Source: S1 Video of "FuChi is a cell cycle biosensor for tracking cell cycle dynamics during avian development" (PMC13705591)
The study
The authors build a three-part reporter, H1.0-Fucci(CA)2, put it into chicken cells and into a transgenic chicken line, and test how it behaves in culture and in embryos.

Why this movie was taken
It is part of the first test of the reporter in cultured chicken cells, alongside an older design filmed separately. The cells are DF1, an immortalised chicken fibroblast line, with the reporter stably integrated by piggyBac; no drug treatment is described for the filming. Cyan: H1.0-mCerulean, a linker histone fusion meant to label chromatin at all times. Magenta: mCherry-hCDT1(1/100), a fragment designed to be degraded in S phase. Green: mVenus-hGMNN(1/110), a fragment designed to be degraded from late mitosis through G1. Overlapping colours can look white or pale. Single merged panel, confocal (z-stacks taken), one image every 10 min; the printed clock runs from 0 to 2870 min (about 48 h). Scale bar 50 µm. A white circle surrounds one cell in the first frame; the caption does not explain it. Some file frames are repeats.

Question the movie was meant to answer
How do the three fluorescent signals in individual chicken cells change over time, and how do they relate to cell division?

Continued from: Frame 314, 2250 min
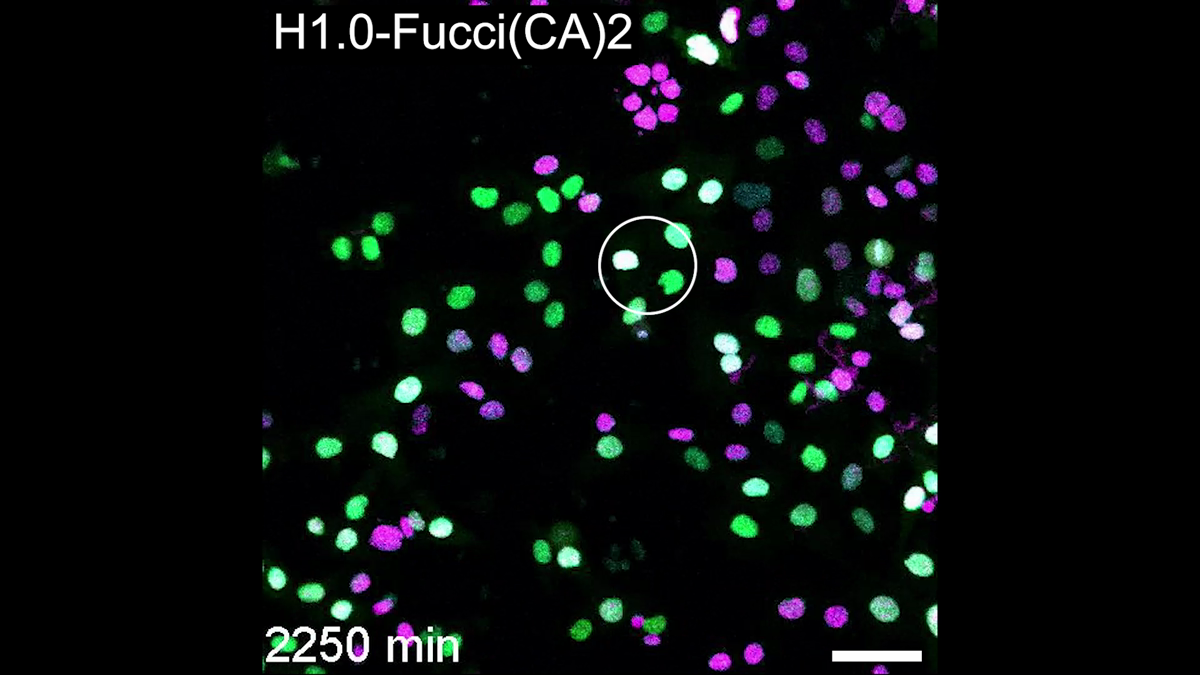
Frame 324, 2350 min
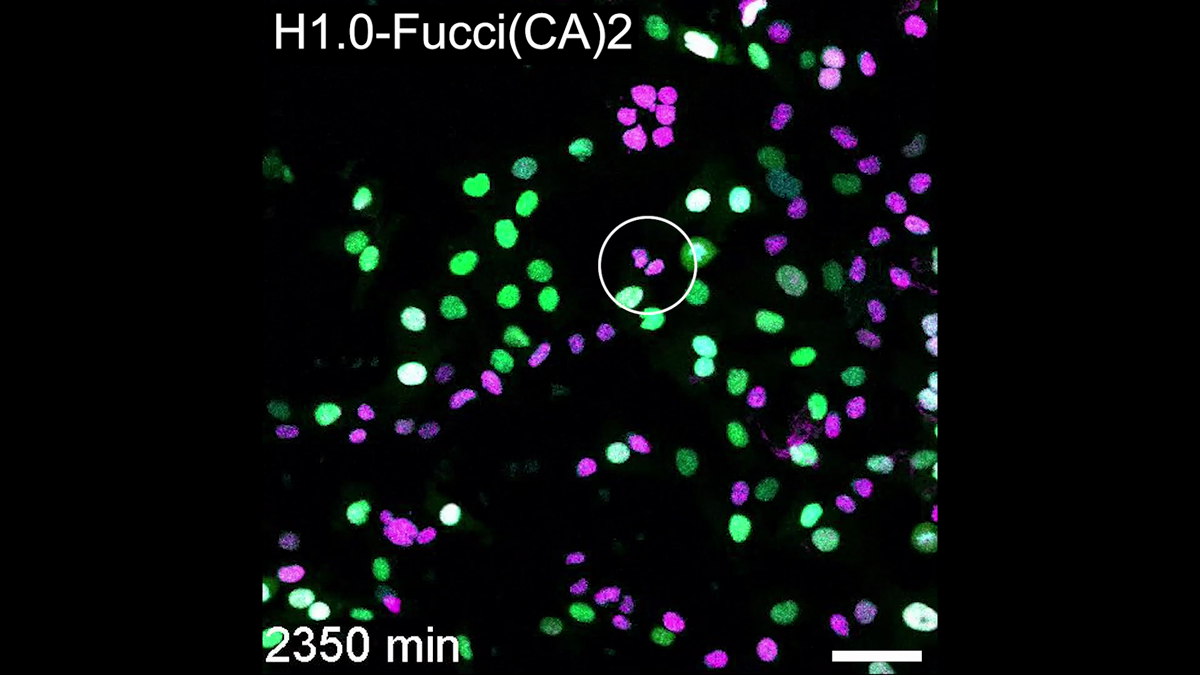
The circled DF1 cell now confirms that its whitening was G2, with CDT1 rebuilding before mitosis. Geminin spreads through the cell around condensing H1.0 chromatin by 2270 min, consistent with envelope breakdown. A plate follows at 2280 min, then two compact chromatin bodies almost free of geminin at 2300 min and two CDT1-rich nuclei by 2320 min. Whitening therefore took hours, but geminin vanished within about 20 min, as expected of APC/C-driven destruction. A neighbour at the circle's edge has rounded into mitosis by 2350 min, and cells near the bottom and left divide in the same order.

The opposite switch is also resolved: a CDT1-rich nucleus right of the circle pales by 2280 min and is geminin-positive by 2300 min, undivided. Two CDT1-positive nuclei at the upper left follow, about 30 min apart.

The multinucleate cluster still holds CDT1 alone about 450 min after failed division, longer than the G1s timed earlier. Abnormal ploidy may be delaying S entry, but arrest is unproven.

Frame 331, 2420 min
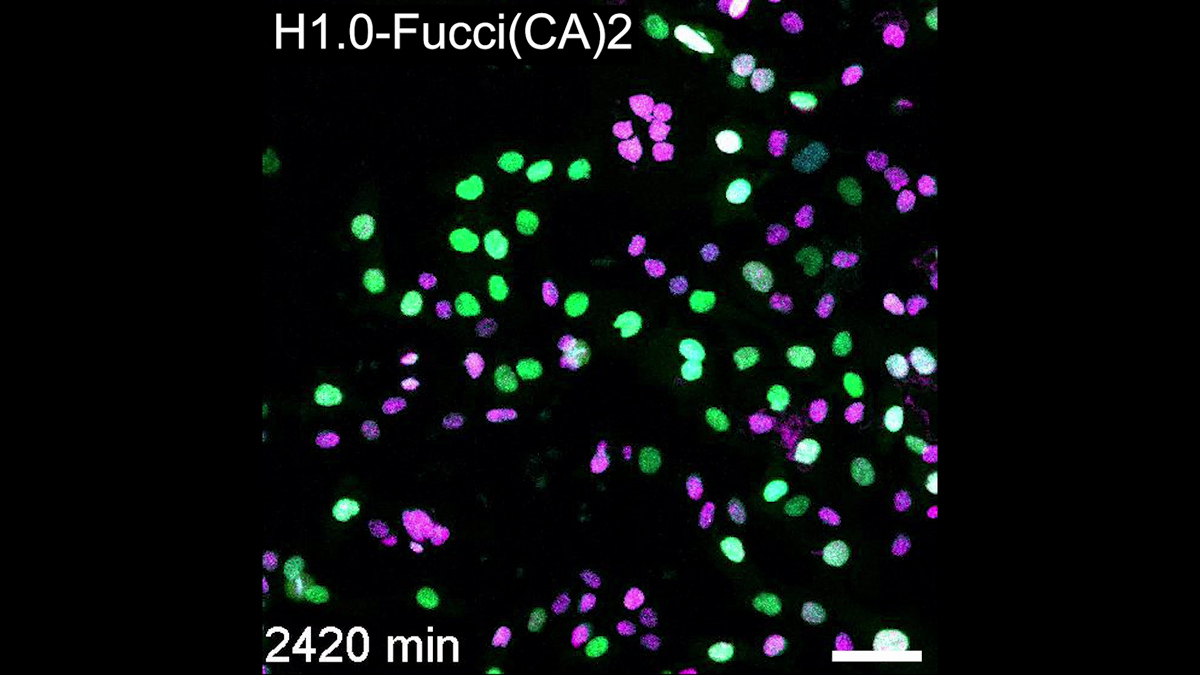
Several DF1 cells leave G2 almost together, and geminin loss again stays tied to chromatin separation. The neighbour at the circle's edge keeps its geminin haze through 2370 min, then is two compact H1.0 bodies almost free of geminin by 2380 min, placing APC/C activation within about 10 min. Its daughters look richer in H1.0 than CDT1, whereas the circled daughters were CDT1-rich at once. Mothers probably differ in how much CDT1 they make or rebuild in G2.

Two triple-labelled cells at the left confirm that their paleness was G2. The upper rounds up by 2360 min and leaves a CDT1-positive pair by about 2400 min. The lower starts later, fills with geminin at 2380 min, separates its chromatin by 2400 min and is geminin-free by 2410 min. Another cell, below the circled pair, fills with geminin at 2410 min and remains mitotic.

The circled daughters move apart, still in G1. The multinucleate cluster remains CDT1-rich about 520 min after failed division, a clear delay of S entry, but a faint rise in its geminin channel hints that the wait is ending.

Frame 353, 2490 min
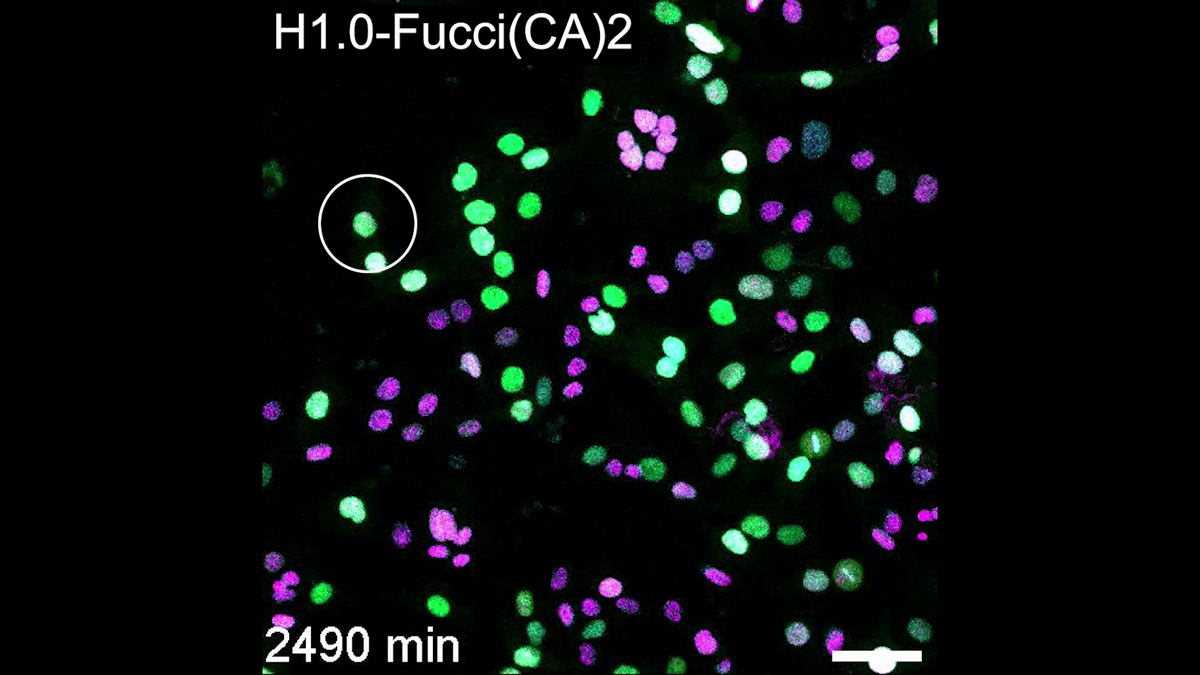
Two more DF1 cells enter mitosis, and their envelopes break down at slightly different times. A bright, geminin-rich cell beside the fibrous signal still has an intact nucleus at 2460 min. By 2480 min geminin fills its rounded body around condensed H1.0 chromatin, which is a sharp plate at 2490 min. A bottom-right cell, already pale with all three signals, becomes brighter and more compact by 2480 min, then releases geminin around condensed chromatin within 10 min. Both still hold geminin, as expected before APC/C acts in anaphase. The mitotic cell below the earlier circled pair has lost its geminin; nearby CDT1-positive nuclei probably include its daughters.

Other cells enter S phase: a pale pair at the top becomes geminin-rich without dividing. Near the right edge, one nucleus loses CDT1, leaving mostly H1.0 and weak geminin, consistent with CRL4-Cdt2 activity.

The newly circled cell remains geminin-positive and undivided, in S or G2. The multinucleate cluster starts to leave its long G1 about 590 min after failed division: its geminin-channel signal has roughly doubled since about 2350 min while CDT1 stays high, the same overlap seen in single cells near S entry. It is therefore delayed rather than arrested.

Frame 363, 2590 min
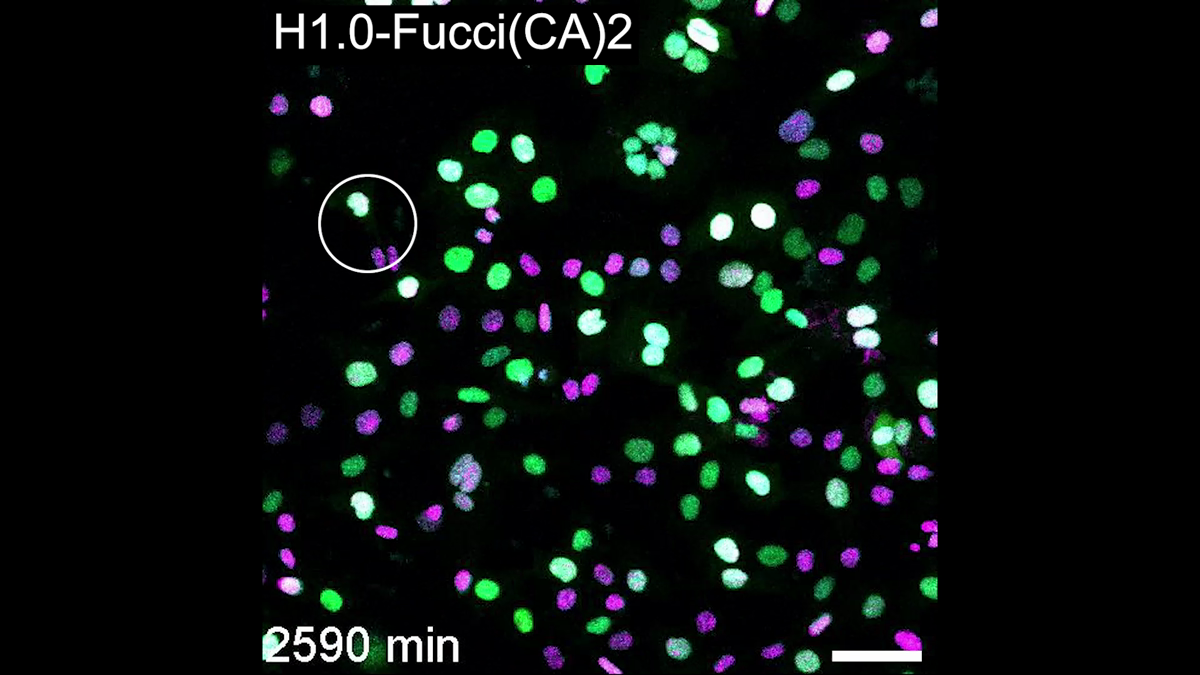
The multinucleate DF1 cell has now entered S phase, so its G1 was long, about 600 min after failed division, but not permanent. Its nuclei pale by 2510 min, lose most CDT1 by 2540 min and are clearly geminin-positive by 2590 min. This near-synchrony fits a shared cytoplasm, but one nucleus keeps CDT1. In other vertebrate cells CRL4-Cdt2 destroys CDT1 where PCNA is loaded on DNA, at replication or after damage (PMC8155957, PMC3460910), so that nucleus may not have started replication, although an overlapping separate cell is possible. The lobed cluster at lower left also loses CDT1, probably beginning the same switch.

Mitotic exit keeps its order. The two earlier plate cells separate their chromatin and lose geminin by about 2510 and 2520 min. The circled cell's neighbour releases geminin at 2510 min, has two geminin-free chromatin bodies by 2540 min, then forms CDT1-positive daughters. A cell in the group to its right does likewise between 2560 and 2590 min.

The circled nucleus whitens without dividing, consistent with CDT1 returning in G2.

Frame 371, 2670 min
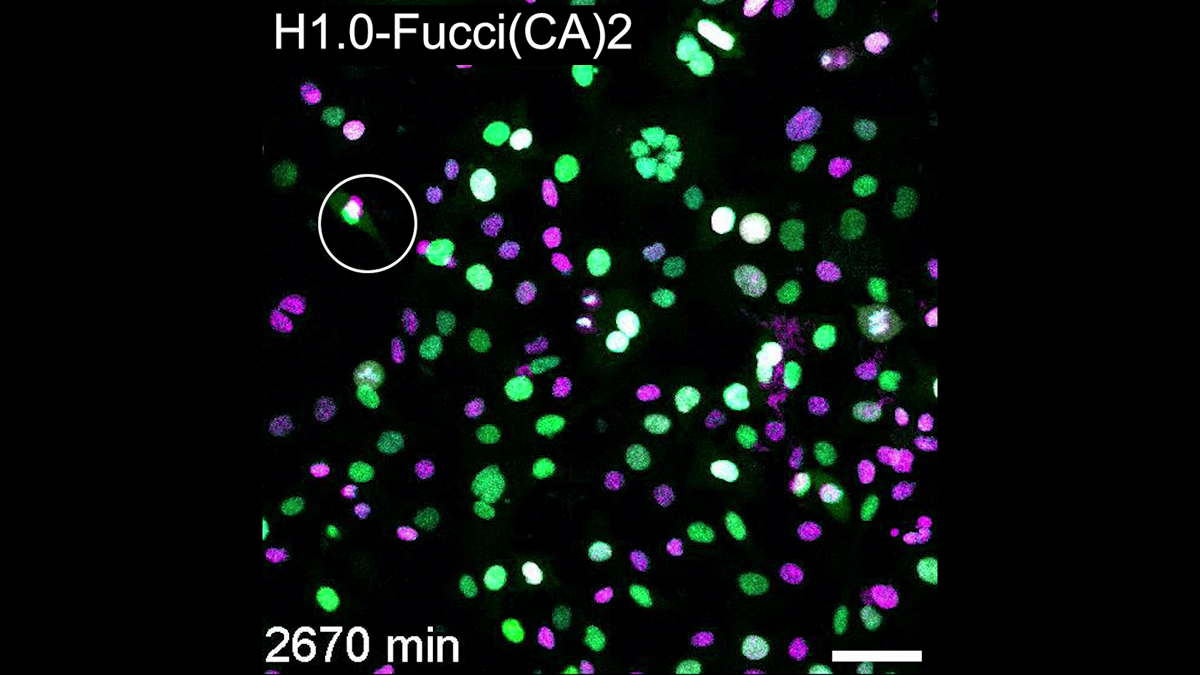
The multinucleate DF1 cell now completes S entry. Its last CDT1-rich nucleus loses that signal after 2600 min and carries geminin like the rest of the ring by 2630 min, roughly 90 min behind the others, so it was probably a late-replicating member rather than an overlapping cell. CRL4-Cdt2 therefore seems to act nucleus by nucleus, even in shared cytoplasm. The lobed cluster finishes the same switch, gaining geminin by about 2630 min.

Meanwhile, a run of G2 cells enters mitosis. The circled cell, white for hours, has released geminin into its elongated body by 2670 min, consistent with envelope breakdown; its chromatin has not visibly separated. Two cells to its right hold geminin around condensed H1.0 chromatin at 2620 min; one has separated chromatin by 2630 min and the other by 2640 min, again placing each APC/C activation within about 10 to 20 min. A central cell does so between 2660 and 2670 min.

At the right, two adjacent triple-positive nuclei become one rounded cell with condensed chromatin by 2670 min, suggesting a binucleate cell entering mitosis as a unit.

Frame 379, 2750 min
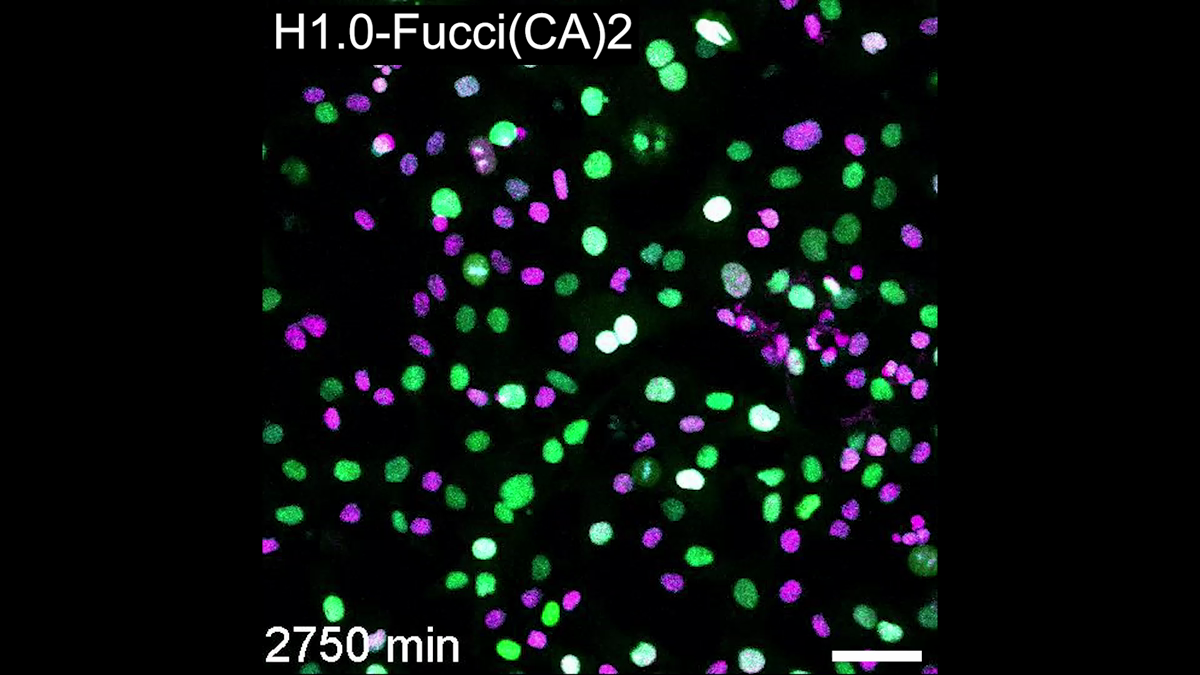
The multinucleate DF1 cell now departs from the normal order. Its geminin-positive nuclei shrink from about 2690 min, their combined area falling from roughly 680 to 360 µm² by 2740 min, and by 2750 min geminin has spread into a weak haze around a few brighter bodies. This came about 200 min after most of the ring switched to geminin, with no return of CDT1, so premature mitosis, nuclear rupture and death all remain possible.

The presumed binucleate cell keeps geminin around multi-armed chromatin through 2700 min, and by 2720 min geminin is fading as the chromatin parts. A ring of small CDT1-rich nuclei lies about 20 µm away by 2750 min, but it sits among the fibrous debris and other cells, so a multipolar exit is only a possibility.

Ordinary exits continue. The circled cell forms an H1.0 plate at 2680 min, has separated, geminin-free chromatin by 2700 min and leaves two CDT1-rich daughters. Below centre, two touching neighbours divide in turn: the first spills geminin at 2700 min, forms a plate and has lost its geminin by 2730 min, while the second still had an intact nucleus then, fills with geminin at 2740 min and holds a plate at 2750 min. Neither shows a delay.

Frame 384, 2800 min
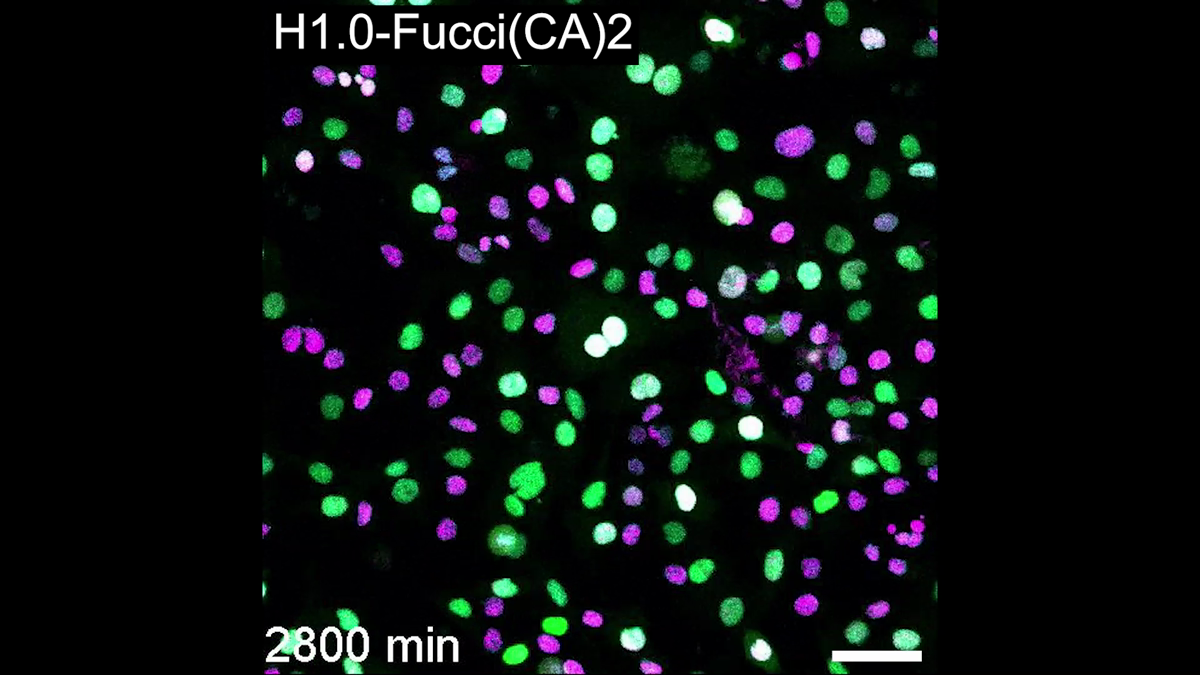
The DF1 cells split between prompt mitotic exit and one stalled outcome. The second neighbour below centre, at its plate at 2750 min, shows two H1.0 bars in a fading haze at 2760 min and is geminin-free by 2770 min, about 30 min after geminin filled the cell. A plate cell at upper left leaves two small CDT1-rich nuclei by 2790 min.

A nearby pair emerges with mostly H1.0 although its mother was triple-positive. Much of its CDT1 stays in the cytoplasm beside the separated chromatin at 2760 min and fades there by 2800 min, so at least here the difference between daughters comes partly from poor CDT1 return to the new nuclei, not only from how much the mother made.

The multinucleate cell forms no daughter nuclei. Its bright bodies fade by 2760 min, yet weak, irregular geminin haze persists through 2800 min, which argues against normal APC/C activation. Stalled mitosis or death now fits better than nuclear rupture alone.

Other G2 cells enter mitosis. A bright triple-positive cell spills geminin through its still-elongated body at 2790 min, then rounds up by 2800 min, so envelope breakdown probably precedes full rounding. A cell at lower left follows.

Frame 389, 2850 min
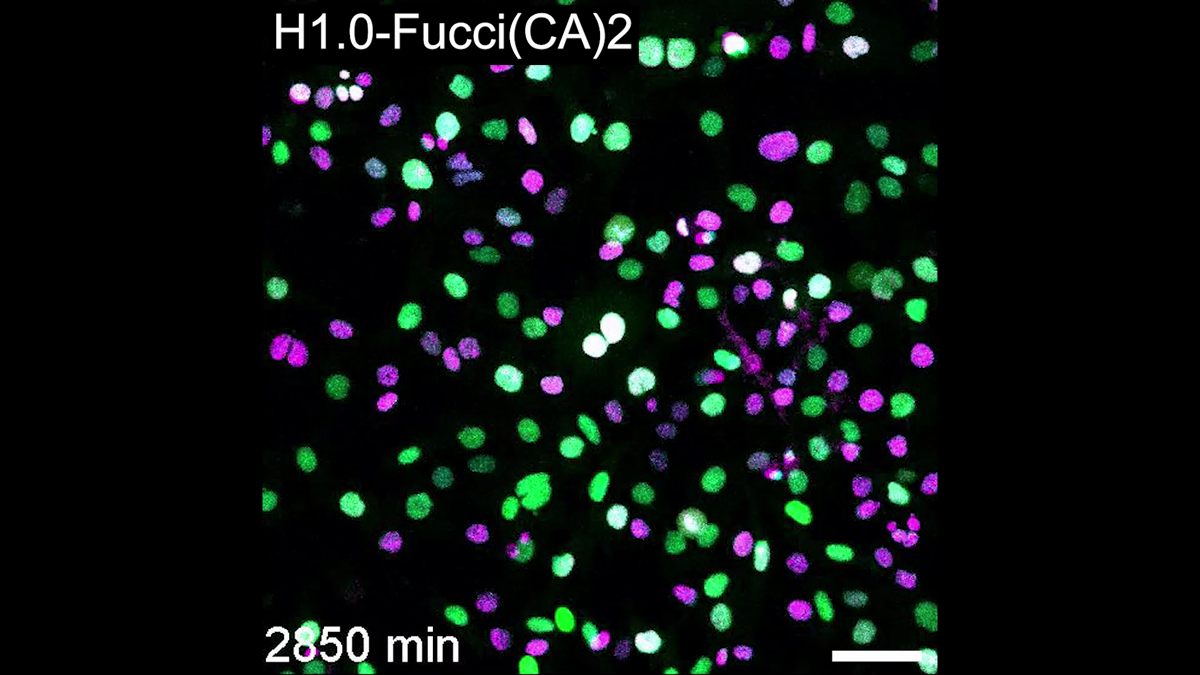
The DF1 cells finish with several mitoses on the usual timetable, while the abnormal multinucleate cell is lost. A bright triple-positive cell below the fibrous signal shows the whole exit: geminin spills through its still-angular body at 2810 min, it is round with an H1.0 plate by 2820 min, and by 2840 min its haze is nearly gone. By 2850 min it has two compact chromatin bodies. Envelope breakdown to geminin loss thus takes about 30 min, as expected if APC/C acts once the spindle is ready. The cell that rounded at 2800 min loses geminin by 2830 min, and the lower-left and bottom cells also leave CDT1-positive bodies. Another, below centre, released geminin by 2830 min and still holds it.

The multinucleate cell's weak geminin haze lasts through 2810 min, then disappears by 2820 min with no recognisable daughters. Death or detachment now seems likelier than continued mitotic stalling, although the cell leaving the imaged depth is possible.

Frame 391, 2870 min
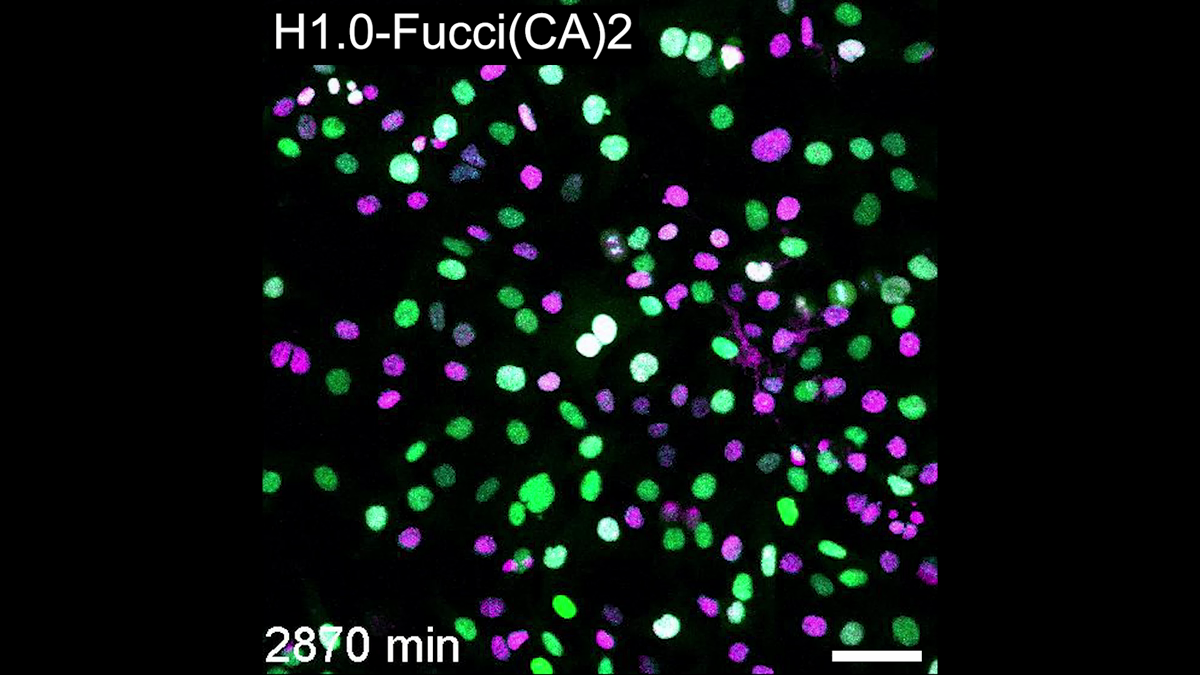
The DF1 cells end the movie still cycling, with each stage of mitosis visible at once. The cell below centre, which had released its geminin by 2830 min, loses most of the haze by 2860 min and is two separated, dim CDT1-positive masses by 2870 min. Its 30 to 40 min from envelope breakdown to geminin loss matches the earlier cell. A rounded cell above the bright central pair keeps geminin through 2860 min, then shows two separated H1.0 masses almost free of it by 2870 min, again placing APC/C activation probably within one 10 min interval. To the right, a pale, bright nucleus releases geminin by 2860 min and forms an H1.0 plate by 2870 min, still holding geminin.

The products of the presumed binucleate cell can no longer be told apart from neighbours among the fibrous debris. A separate tight group of small CDT1-rich nuclei at the edge, in view since about 2480 min, still lacks geminin after some 390 min, consistent with another slow G1 in a multinucleate cell. The bright central pair stays triple-positive, probably in G2. Chicken cells therefore appear to follow the designed order, while fused or multinucleate cells vary in timing and outcome.

